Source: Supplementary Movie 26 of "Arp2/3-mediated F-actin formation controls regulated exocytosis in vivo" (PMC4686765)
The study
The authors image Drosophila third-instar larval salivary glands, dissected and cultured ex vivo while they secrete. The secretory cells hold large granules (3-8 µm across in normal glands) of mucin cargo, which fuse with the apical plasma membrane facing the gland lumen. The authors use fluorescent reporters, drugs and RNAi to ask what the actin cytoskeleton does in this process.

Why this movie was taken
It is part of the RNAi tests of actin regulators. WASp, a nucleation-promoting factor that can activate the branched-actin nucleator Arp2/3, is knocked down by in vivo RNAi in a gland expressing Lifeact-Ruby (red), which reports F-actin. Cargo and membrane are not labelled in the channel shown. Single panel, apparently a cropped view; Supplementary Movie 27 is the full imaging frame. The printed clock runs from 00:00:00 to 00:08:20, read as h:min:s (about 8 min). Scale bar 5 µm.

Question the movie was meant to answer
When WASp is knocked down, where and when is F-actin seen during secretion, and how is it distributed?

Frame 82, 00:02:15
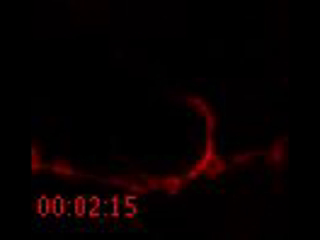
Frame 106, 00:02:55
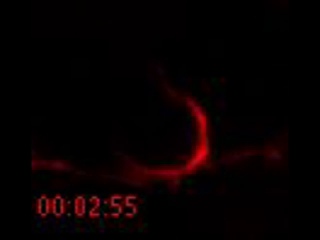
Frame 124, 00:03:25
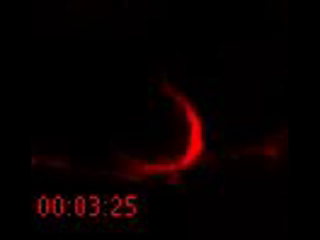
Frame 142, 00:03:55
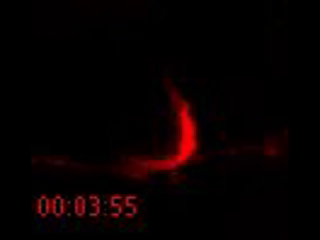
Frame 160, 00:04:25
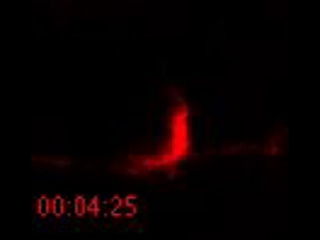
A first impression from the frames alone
The actin coat grows only on one flank and the base, and thickens there instead of spreading to close. Seen: the Lifeact arc appears along most of the flank at once (about 00:01:40), extends along the base, then thickens several-fold where it already exists. The far end of the base only forks into a faint rising edge, and the rest of the far side stays nearly dark through 00:04:25. Established: in normal glands a fused granule gains a nearly complete coat, and WASp-Arp2/3 acts with formin-made actin. Inference: reduced WASp may leave local reinforcement intact but impair coverage, so that actin or its activators accumulate in one membrane domain. The asymmetry could also be an optical-section effect, or could reflect contact with the cortex and the neighbouring granule.

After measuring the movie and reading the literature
One-sided actin coat on a WASp-depleted granule
In a fly salivary gland with reduced WASp, one large presumed secretory granule gains actin on only one side and its base, and that strip thickens and folds up instead of closing; the paper already shows this same event and calls its actin uneven.

The tests that would settle the cause, a membrane marker, a volume stack, and coat coverage against granule size in controls, cannot be run on these movies. What follows is one large WASp-RNAi event in one plane.

When a glue granule fuses in a normal gland, actin covers it all round. In control Movie 3, 3 of 3 granules measured are covered over the whole outline at 25% of peak, though at a 40% threshold two first dim images fall to 0.94 and 0.64. The granule of Movie 26 behaves differently. At about 95 s a faint line appears along some 3.5 um of one flank within one or two 5 s images, and a dim tail then creeps away from the cortex over the next minute. From about 150 s the base brightens. The flank signal rises about tenfold and widens from 1.2 to 2.3 um, late points saturating, while the opposite side stays at background. Coverage of a fitted circle stays at 0.47-0.53 (the base bins include cortex, and the two earliest frames may include the printed clock). The observation is right. One thing is missing from it: after about 230 s the strip shortens and folds into its own corner, so part of the thickening may be compaction.

Is this a failure to close because WASp is low? One Arp3-RNAi granule in Movie 21 is a similar open bowl, bare on its cytoplasmic side (0.58-0.61), that thickens in place and splits into two plates. That fits a shared branched-actin origin. Against it, 4 of 4 clearly scored small granules in the same WASp-RNAi gland are ring-like (0.83-1.0 at 25%; 0.58-1.0 at 40%), with one ambiguous. Granule size or incomplete knockdown must therefore be considered. The bare membrane, the cause and the confinement of activators are untested.

The finding is in the source paper. Its text says WASp-RNAi granules keep 'limited and unevenly distributed' F-actin, likely linear, and Supplementary Fig. 6e prints this same event, one-sided arc and thickening included. Later work in this gland reports stalled, actin-coated vesicles when Arp2/3 is inhibited, without one-sided coats in the passages I read. What I found neither stated nor plotted is narrower: coverage stays fixed while intensity climbs, the patch folds, and small granules in the same gland look closed. I score it low: a correct reading of a phenotype the authors already show.

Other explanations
1) Size: a granule about 11-12 um across has several times the membrane of a normal one, so a limited supply may cover only part, whatever the nucleator. For: WASp-RNAi granules swell (Supp. Fig. 6b; cargo movie), and the small granules in this gland are ring-like. Against: no test; no control granule of this size was found. About 0.25 as sole cause; it may act together with WASp loss. 2) Optical section or tilt, with the coat closing out of plane. For: single plane, no volume. Against: a section through a complete shell gives a closed outline, as in 3 control granules. About 0.1. 3) Not one closed granule, but a cortical fold or the face between two neighbours. For: no membrane marker, and the spent granule sits at the foot of the flank. Against: the arc curves to a cap and the Arp3 case is a recognisable bowl. About 0.1. 4) Compression, bleaching or clipping as sole cause: rejected, since the flank saturates while the far side stays at background.

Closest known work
PMC4686765 (opened, source) is nearest: same granule, same conclusion of limited, uneven F-actin; it lacks a coverage measurement. PMC10501449 (passages read): Arp2/3 inhibition by CK666 in the same gland gives stalled, actin-coated vesicles with narrow pores, so coats can form with Arp2/3 inhibited; no one-sided coat in the passages read. PMC10038153 (passages read): Swip-1 and a Dia then WASp-Arp2/3 order; no half coat in the passages read. PMC4359923 (abstract only): contraction of actin coats on lamellar bodies. PMC5399783 was not available. Left as new: only the coverage-against-intensity numbers, the folding, and ring-like small granules in the same gland.

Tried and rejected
Whole-field template matching gave other sites and was wrong; restricting to the Supp. Fig. 6c box with a 180 degree rotation gave NCC 0.76, confirmed by eye. One matching run returned nothing. The idea that all coats in the WASp-RNAi gland are open was rejected. The structure at full-frame frames 425-433 lies against the cortex and was not counted as a ring. Signal after about 235 s is saturated and is a lower bound.

